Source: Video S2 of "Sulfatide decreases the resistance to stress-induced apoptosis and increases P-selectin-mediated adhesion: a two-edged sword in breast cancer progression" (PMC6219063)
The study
The authors alter the synthesis of sulfatide, a sulfated glycolipid of the cell surface, in human breast cancer cell lines and test its effects on cell death, tumour growth and adhesion. The cells here are MDA.SUL: MDA-MB-231 cells, which normally lack sulfatide, transduced with the enzyme GAL3ST1 so that they make it.

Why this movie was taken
It belongs to the flow adhesion assay. CHO-Pro-5 cells expressing human E-selectin were grown to a confluent layer on the floor of a parallel plate flow chamber (250 µm gap). MDA.SUL cells stained with CellTracker dye were injected over them and filmed through an inverted microscope at 200×. The bright spots are the stained cancer cells; the CHO layer is unstained and forms the dark background. There is one grey panel, without labels, clock or scale bar. The matching still figure gives a shear of 1 dyn/cm² and a 5 s perfusion; the frame interval of the movie is not stated.

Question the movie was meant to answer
How do the sulfatide-expressing cancer cells behave over an E-selectin-expressing cell layer under flow?

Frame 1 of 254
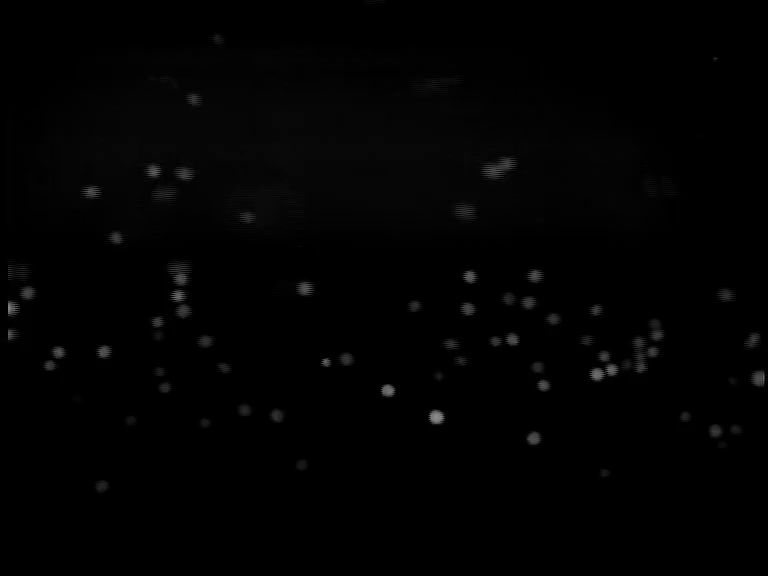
The system models how a blood-borne tumour cell meets a vessel wall. CHO cells displaying human E-selectin stand in for inflamed endothelium, and MDA.SUL cells carrying sulfatide pass over them in flow. E-selectin is a lectin that normally binds sialylated, fucosylated glycans such as sialyl Lewis x. Its bonds form and break quickly, so in leukocytes they slow a cell into rolling, and stronger attachment can follow. Sulfatide is an established ligand for P-selectin and L-selectin, while its binding to E-selectin is less certain. The experiment therefore asks whether these cells are carried past, tethered briefly, rolled or held.

At this moment dozens of cancer cells are in view, nearly all rounded and mostly single, with a few close groups; none is visibly spread, as expected of cells just brought into suspension. Several cells have edges split into horizontal combs or are drawn into faint streaks, because they moved between the two interlaced fields of the frame, so flow probably already runs along that axis. Others have crisper outlines and are probably slower, near or on the CHO layer. One frame cannot separate bound cells from slow-drifting or settled ones, nor give the flow direction. Cell brightness reflects dye load and focus, not sulfatide.

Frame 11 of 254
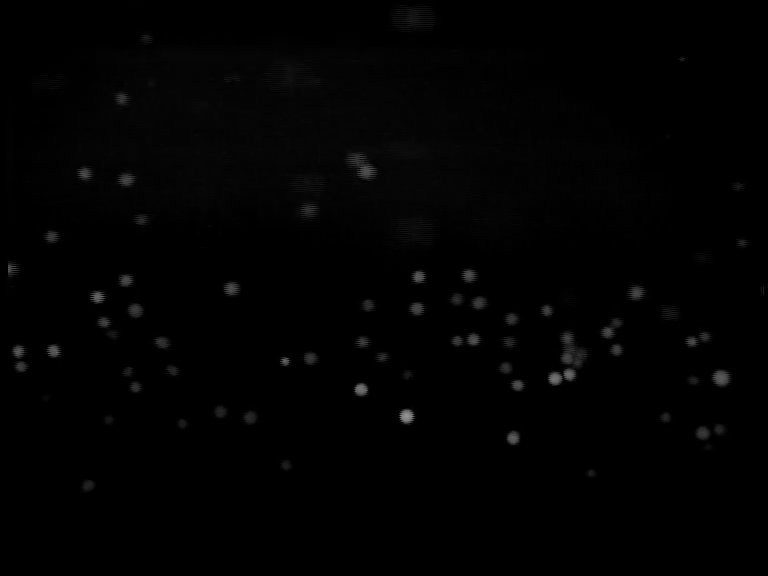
Flow is carrying the cancer cells over the E-selectin layer, all in one direction, and none that I can follow has stopped. Two motions separate. Blurred cells, probably higher in the chamber where fluid moves faster, cross up to several cell diameters per frame. The in-focus cells travel more slowly, about one to ten diameters over the whole interval, at nearly steady pace.

Among the focused cells, speed rises fairly smoothly from one side of the field, and neighbours move together. That points to a fluid gradient across the field, perhaps from a nearby side wall or uneven flow, more than to bonding by individual cells. In a touching pair on the faster side, the outer cell swings from trailing to leading while the two centres stay about one diameter apart. A gradient alone should carry the faster cell away, so the two may be stuck together and turning as a doublet.

Brief selectin tethers or rolling could still slow cells near the layer, but I see no clear pause-and-release. Without a frame interval, their speed cannot be compared with that of unbound cells.

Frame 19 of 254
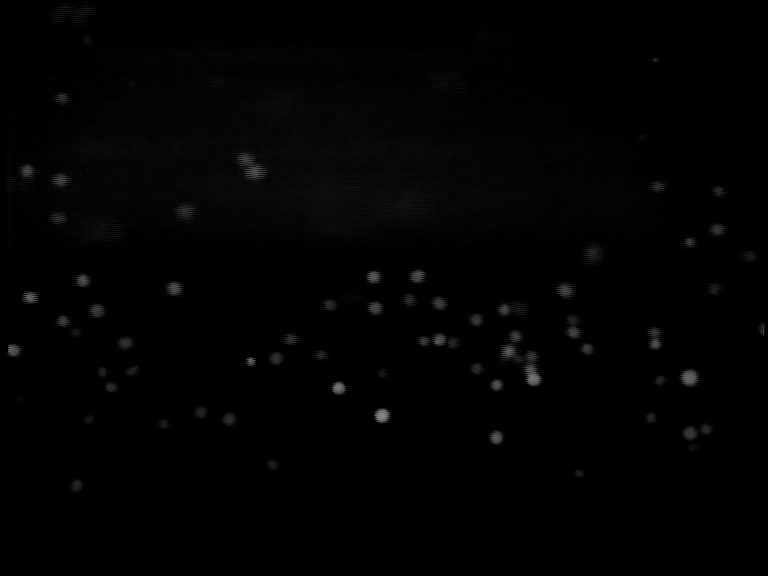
Flow is still carrying every cancer cell I can follow over the E-selectin layer, and none has arrested. The slowest advance about one cell diameter over the interval, and a bright, sharply focused one keeps a nearly even pace, with no stop-and-go that would mark a tether forming and breaking.

Neighbours, however, do not share one speed. In the loose cluster, fainter or blurrier cells slide past the brightest one, which lags at the pace of another focused cell nearby. On the faster side, a slightly blurred cell and the touching pair cover about twice the distance of sharper cells. My smooth sideways gradient therefore holds mainly on the slow side; elsewhere, differences in height above the layer probably matter too. In the touching pair the outer cell keeps the lead it has just gained, but its lead stops growing and is shrinking by the end while the cells stay in contact. Two cells in lanes of different speed should keep separating, so the pair is more likely stuck together and turning.

Slow cells could be drifting close to the layer or rolling on rapidly exchanging selectin bonds. Steady motion alone cannot separate these without an E-selectin-free control.

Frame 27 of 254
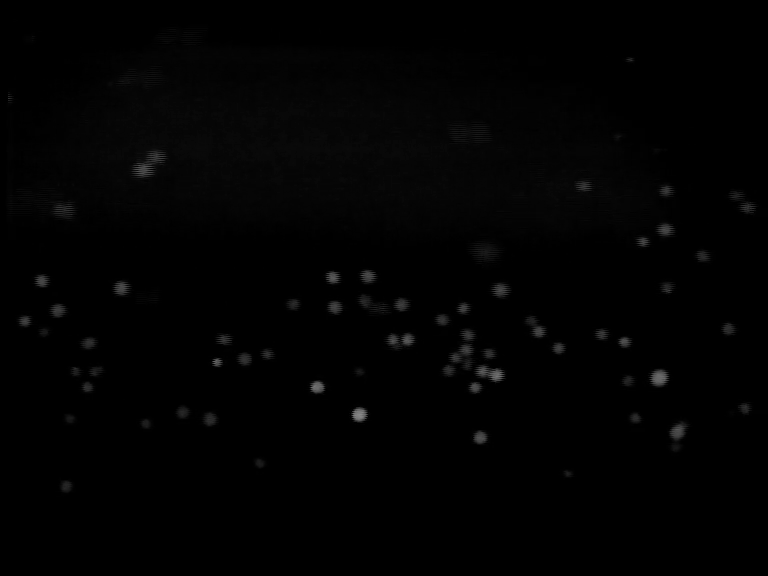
The cancer cells keep drifting steadily over the E-selectin layer, and none arrests. The bright, sharply focused cell again takes nearly equal steps, covering about one and a half diameters, with no pause and release. The slowest cells cover just under one diameter, while some blurred cells travel eight or more.

The touching pair is the most informative. Its trailing cell swings ahead of its partner while the two stay in contact and keep nearly the same spacing across the flow. This cell lies on the slower side, so the sideways gradient should have held it back. Probably the two are stuck together and tumbling in the vertical shear near the floor, with each cell leading in turn; independent cells passing at different heights could look similar.

Height differences, or weak contact with the layer, would also explain two close neighbours that started level: one travels nearly twice as far as the other. Free drift still explains all this motion; rolling is not excluded.

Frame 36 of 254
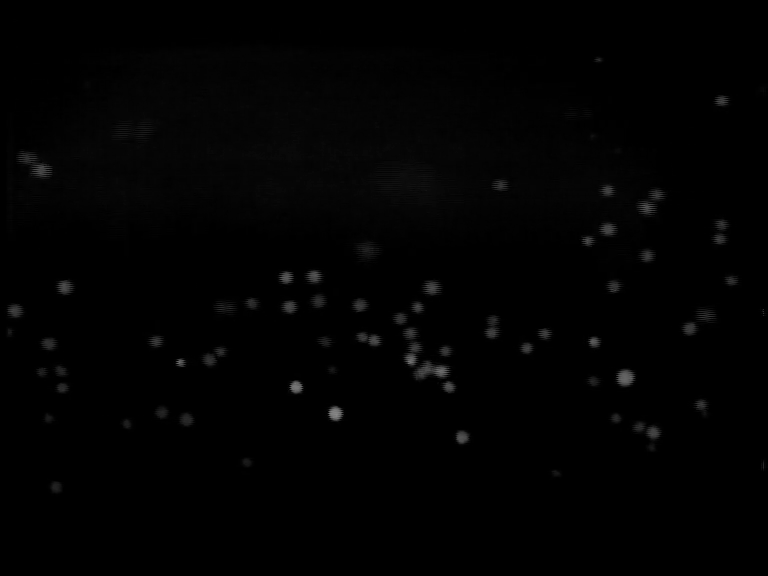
The flow is still carrying the cancer cells over the E-selectin layer without arrest. The bright, focused cell moves about one and a half diameters in near-equal steps, and the slowest cells move about one, so I see no pause-and-release typical of intermittent selectin tethers.

The touching pair now reverses its order: the outer cell, which trailed, draws level and takes the lead, with the two still in contact. Because its partner led the previous exchange, this alternation strengthens the case for a tumbling doublet; two independent cells at fixed heights should not keep trading places. Their union is cell to cell and says nothing about E-selectin.

Other encounters look different. Near the slow side, a faint cell overlapping a brighter one emerges well ahead after covering nearly twice its distance, and a blurred cell sweeps past several focused cells. These cells probably travel at different heights, passing without capture. Smooth near-floor rolling remains possible, but this interval adds no evidence for it.

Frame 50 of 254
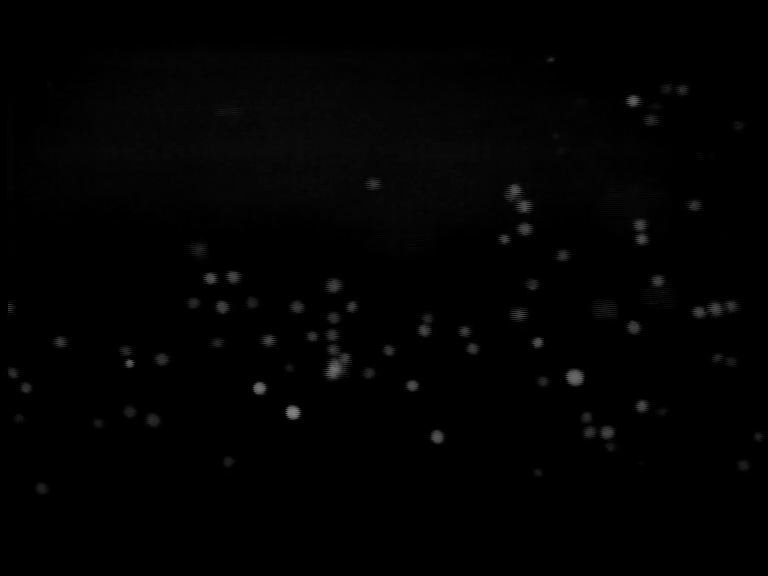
The cancer cells still pass over the E-selectin layer without arresting, and even crowding near the floor does not lead to capture. The bright, focused cell covers about three diameters in nearly even steps, and the slowest cells about one, with no clear pause and release.

The central cluster is not one cohesive clump. One bright member moves over slower neighbours toward the front while a fainter cell falls out behind, and nearby a cell slides past its close neighbour without slowing. They probably overlap at different heights rather than adhering to each other.

The tumbling doublet has been carried out of view. In another close pair upstream, the outer cell goes from trailing to leading at nearly constant spacing, possibly a second doublet, but it also comes to overlap a third cell, so passing is equally plausible.

Small particles, probably cell fragments, travel at about half the speed of whole cells in neighbouring lanes. Their centres can sit closer to the floor in slower fluid, so slowness alone need not mean E-selectin bonding.

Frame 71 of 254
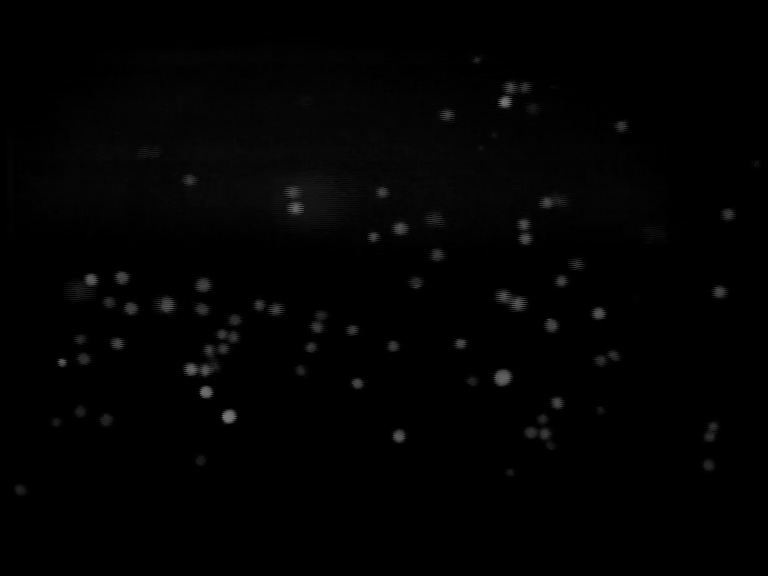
The cancer cells keep passing over the E-selectin layer without a visible arrest. The bright, focused cell advances about four diameters in nearly even steps, and the slowest near the slow side moves about two, with no pause and release.

The close pair I was unsure of now behaves like a second tumbling doublet. The outer cell leads at first, its partner takes over, and then the outer cell leads again, at nearly constant spacing across the flow. The pair as a whole moves steadily, about fifteen diameters, so its rotation fits free suspension in shear, and no floor bond visibly slows it. The third cell that overlapped it falls behind, so it was probably passing at another height. Another pair travels side by side without changing order; it could be a doublet lying across the flow or two cells at matched height.

The central cluster opens into a row, and its members catch or pass a sharper, slower cell without being held, again favouring overlap over cohesion. Smooth near-floor rolling still cannot be excluded.

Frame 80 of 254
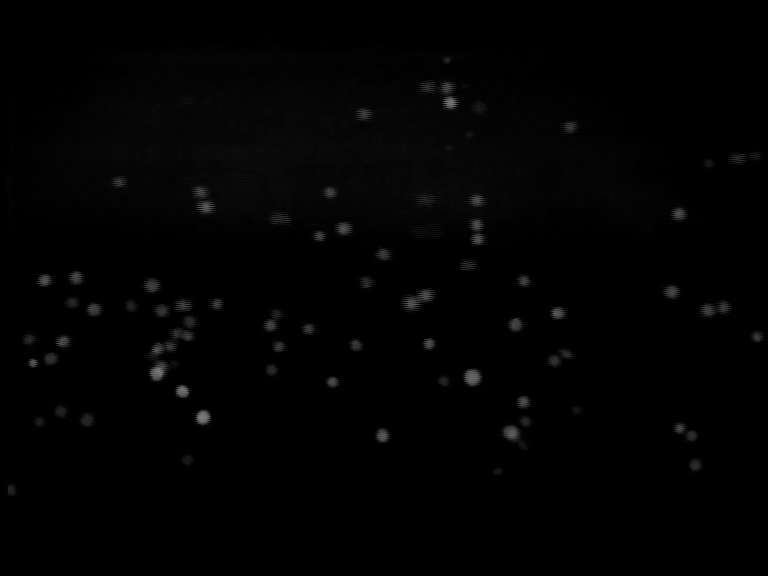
The cancer cells continue to drift over the E-selectin layer without arresting or visibly pausing. The bright, focused cell advances nearly two diameters in even steps, and the slowest move about one or less.

The second doublet, on the faster side, ended the last interval with its outer cell just ahead. That lead now grows to rather more than half a diameter and then shrinks, at steady spacing across the flow, while the pair travels some six diameters without slowing. This is part of the same tumbling cycle, so it is still turning freely. A different close pair, upstream of the central cluster, also travels about six diameters: its outer cell leads, draws level and then falls behind at nearly constant spacing. It is probably a third doublet, which strengthens the case for cells stuck to each other and tumbling in shear.

Beside the central cluster, a blurrier cell overtakes a focused one, overlapping it briefly, and covers about twice its distance. Neither cell clearly changes pace, so they probably pass at different heights. E-selectin-supported rolling remains unproven.

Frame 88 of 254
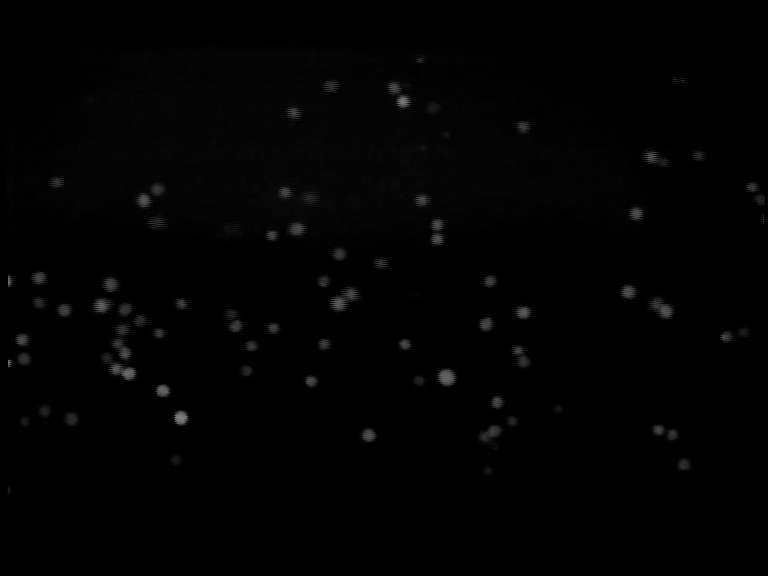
The first capture of the movie happens now: one cell of the second doublet stops on the E-selectin layer. The pair arrives still tumbling, its cells level near frame 82. It drops to about two-thirds of its pace for a few frames, speeds up again, and then, between frames 85 and 87, the fainter outer cell goes from more than half a diameter per frame to rest. Its brighter partner, about one diameter away, is carried on and now lies obliquely downstream, pivoting about the stopped cell. Neighbours keep moving, so the flow has not stopped.

The stop takes two or three frames, without stop-and-go or a long rolling approach. Fresh bonds could do this, with E-selectin as one candidate, but so could a snag on the CHO layer. The dip in speed one to two diameters upstream hints at something uneven there.

The other cells keep riding the flow: the bright, focused cell advances about one and a half diameters evenly, the slowest just under one. The third doublet travels about five diameters with its inner cell leading throughout. Beside the central cluster, a blurrier cell crosses a focused one and emerges ahead, and toward the slow side an apparently single bright cell resolves into two, so these were probably stacked in depth rather than bonded.

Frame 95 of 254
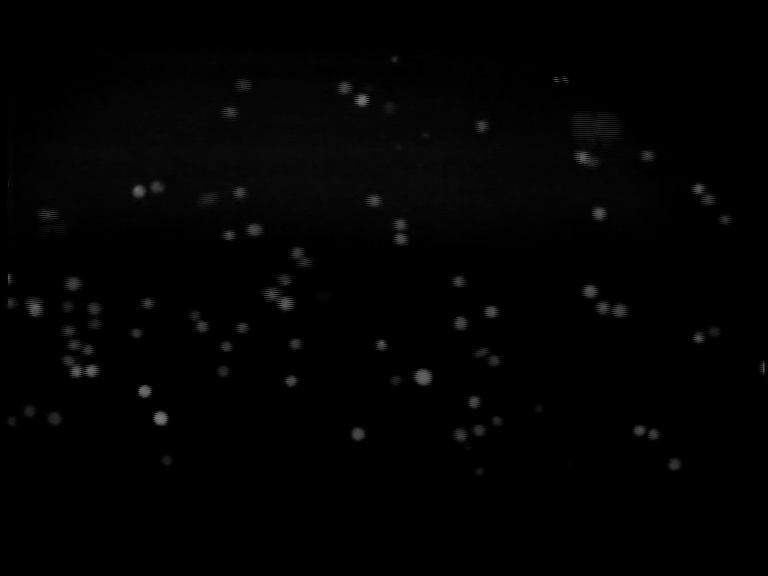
The newly captured cancer cell holds its place on the E-selectin layer and now controls its partner. The fainter outer cell stays put while neighbours in nearby lanes travel about three to seven diameters, so the flow is still pulling on it. Its brighter partner swings from oblique to almost directly downstream and slows to rest at a nearly constant separation of a little over one diameter. The fainter cell is probably the anchor, with drag turning its attached partner into line with the flow.

A free doublet would have gone on turning, so its tumbling has been replaced by a pivot about a fixed point. E-selectin bonds could supply the anchor, but nonspecific adhesion or snagging on the CHO layer remain possible. Whether the brighter cell also binds the layer is unclear.

Capture is still rare: the other cells I can follow, including the slowest, keep drifting, and blurred cells still pass focused ones.

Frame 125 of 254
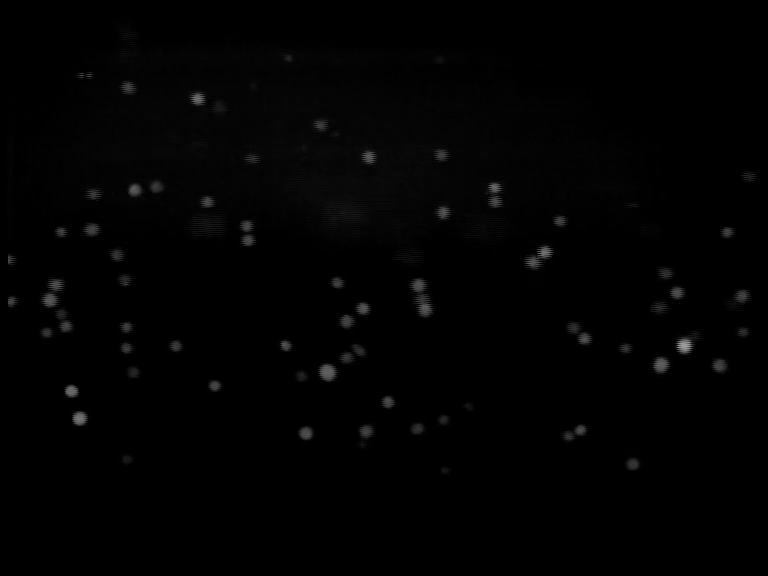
The captured pair stays on the E-selectin layer while neighbours stream past, so this is a sustained arrest and not a brief tether. The fainter upstream cell holds its place. Its brighter partner, which I described as coming to rest, creeps about a third of a diameter downstream, widening their separation. Drag is probably stretching the contact between them, or pulling slack from a membrane tether or floor bonds. E-selectin remains only one possible anchor.

The pair has not seeded a cluster, even on contact. A cell drifting down almost the same lane slows to about half its pace one to two diameters short of them, before touching anything stained. It then meets the captured cell, slides around the slow side of both, and leaves faster than it came. The doublet itself slowed at that spot just before capture, so an unstained unevenness in the CHO layer, such as a raised cell, is a reasonable guess; the captured cells also disturb the flow.

No other cell I can follow stops: the large bright cell advances over five diameters evenly and the slowest move about two and a half. Several close pairs exchange leaders at nearly constant spacing, some repeatedly, as tumbling doublets would. Cell-to-cell sticking therefore seems commoner here than capture by the layer.

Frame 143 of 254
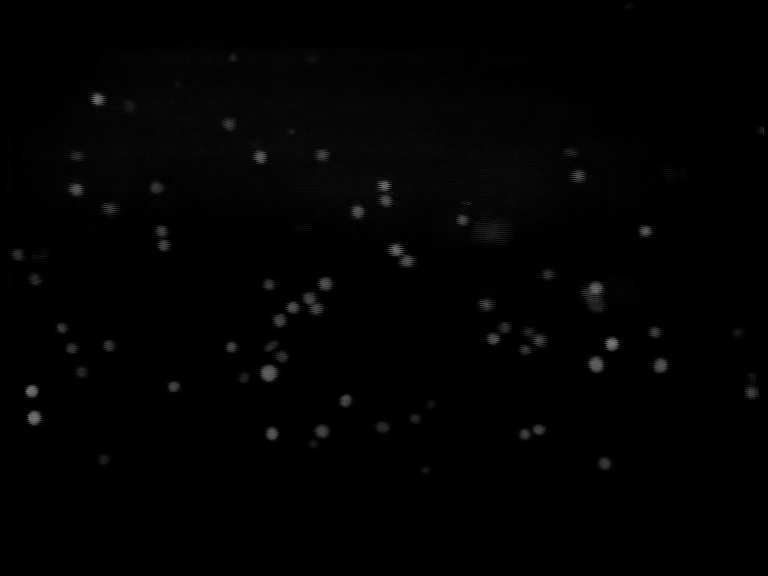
The captured pair has broken apart. The fainter upstream cell keeps its grip on the layer, while its brighter partner lingers briefly, edges forward, then is carried off about four diameters by the flow. Once free it moves steadily at roughly the pace of drifting neighbours, without visible re-tethering. The earlier creep was therefore probably a link yielding under drag, either between the cells or from the partner to the layer.

A cell in the adjoining lane approaches the captured one, nearly stalls about two diameters away, shifts sideways, then leaves at about twice its approach speed. A brief tether followed by lift into faster fluid would fit. However, it stalls where the doublet slowed before its capture and where the last passing cell slowed before contact. A doublet farther over, on the slow side, also bows about a third of a diameter outward and back as it passes. Cells slowing at one place and parting around it suggest a fixed, unstained bump in the CHO layer, which could have snagged the captured cell without E-selectin.

Elsewhere the cancer cells drift on without arrest. One close pair exchanges leaders and another swings oblique and back, consistent with tumbling doublets.

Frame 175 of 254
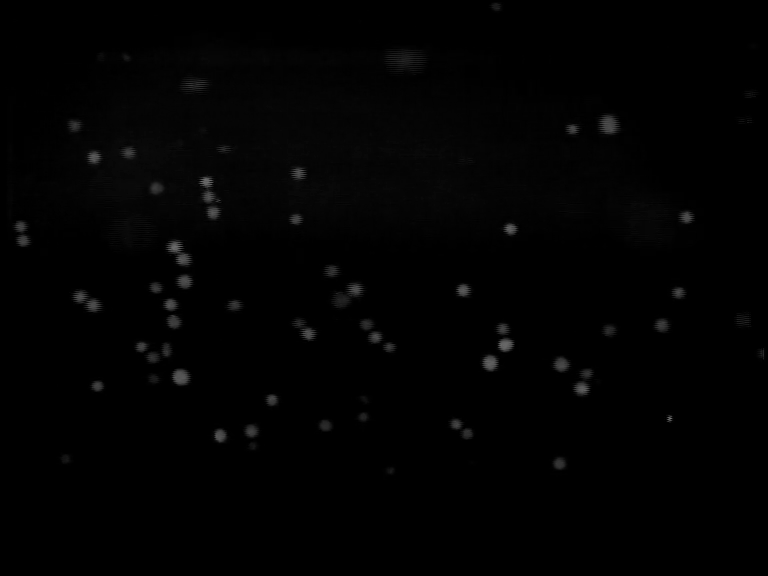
The E-selectin layer still holds its one captured cancer cell, now alone and without visible slip since its partner left. That makes a lasting anchor more likely than rolling, though E-selectin is still not shown to supply it. Two cells pass about two diameters away on its outer side without stalling or sticking. Any bump in the CHO layer is therefore probably local, or lies on the other side, where the earlier cell stalled.

No second cell arrests; even the slowest drift steadily by about three diameters. Cell-to-cell sticking remains the commoner contact. Two close pairs each swap leaders twice while travelling some twelve to fifteen diameters, the tumbling expected of doublets in shear. A third pair, inside the central cluster, appears to swap too, and slips past its neighbours at nearly twice their speed. Those neighbours are not pulled along, supporting different heights over a cohesive clump. Slow, smooth rolling by the near-floor cells is still possible.

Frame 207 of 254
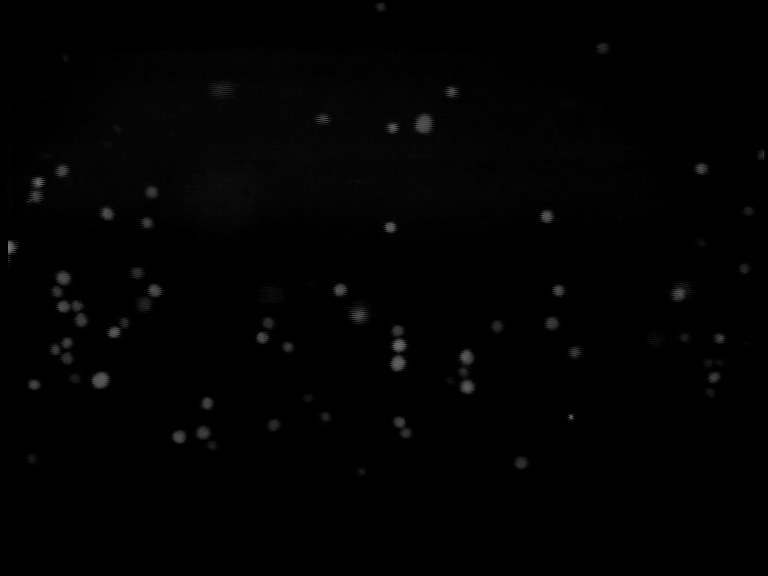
The captured cancer cell has survived a direct collision. A tumbling doublet drifts onto it, overlaps it, and is carried off still joined and still turning. The doublet first slows to about half its pace one to two diameters upstream, before contact, where earlier cells also slowed; it regains speed as it crosses, and its brighter outer cell leaves slightly faster than it first approached. During the encounter the captured cell is pushed about a third of a diameter downstream and toward the slow side, then holds its new place. The anchor therefore has some give, perhaps a tether or contact patch that pivots or stretches, or bonds that break and re-form; E-selectin remains only one candidate. Repeated slowing at one place makes a fixed, unstained obstruction in the CHO layer more likely. Neither member of the doublet is recruited.

No other cell I can follow arrests. Cells in all lanes slow together, by about 20% over the interval, continuing a gradual decline under way since early in the movie. Small particles and turning doublets slow as well, which suggests weakening flow, perhaps with settling, more than spreading adhesion. Several pairs swap leaders; one focused cell and its blurrier partner change places at steady spacing, as a tumbling doublet would. Smooth near-floor rolling remains untested.

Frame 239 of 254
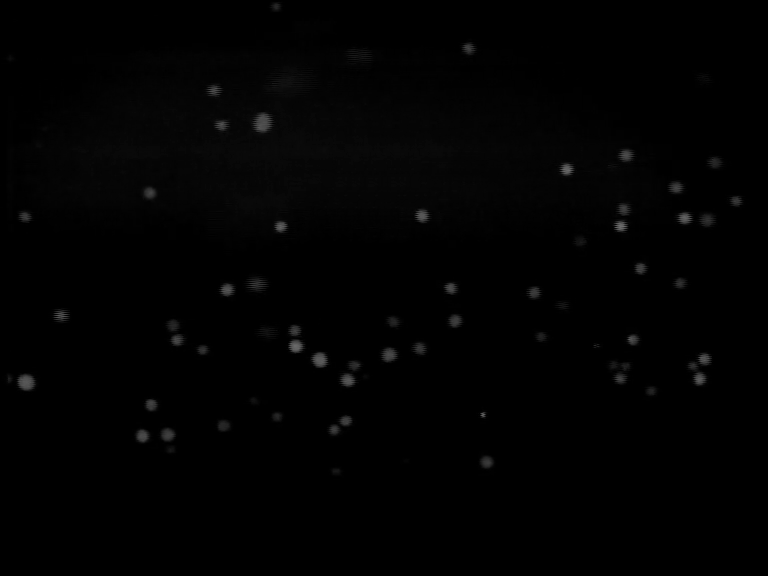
The captured cancer cell keeps its hold on the E-selectin layer, shifting by no more than about a fifth of a diameter while neighbouring cells drift on. No cell strikes it this time, so the new foothold is tested by flow alone and proves firm. One cell on its slow side, two to three diameters away and already abreast at the start, leaves at a steady pace without stalling.

The slowing I noted last time does not progress. Focused cells in separate lanes keep nearly even steps, perhaps quickening slightly at the end, which fits a fluctuation in flow better than spreading adhesion. Even the slowest cells advance about two diameters, and I see no new arrest.

Two close pairs swap leaders once at roughly constant spacing, as tumbling doublets would. In the central row, one bright cell falls behind its faster neighbour, more like separate cells in different flow than a cohesive clump. Slow rolling near the floor is still not excluded.

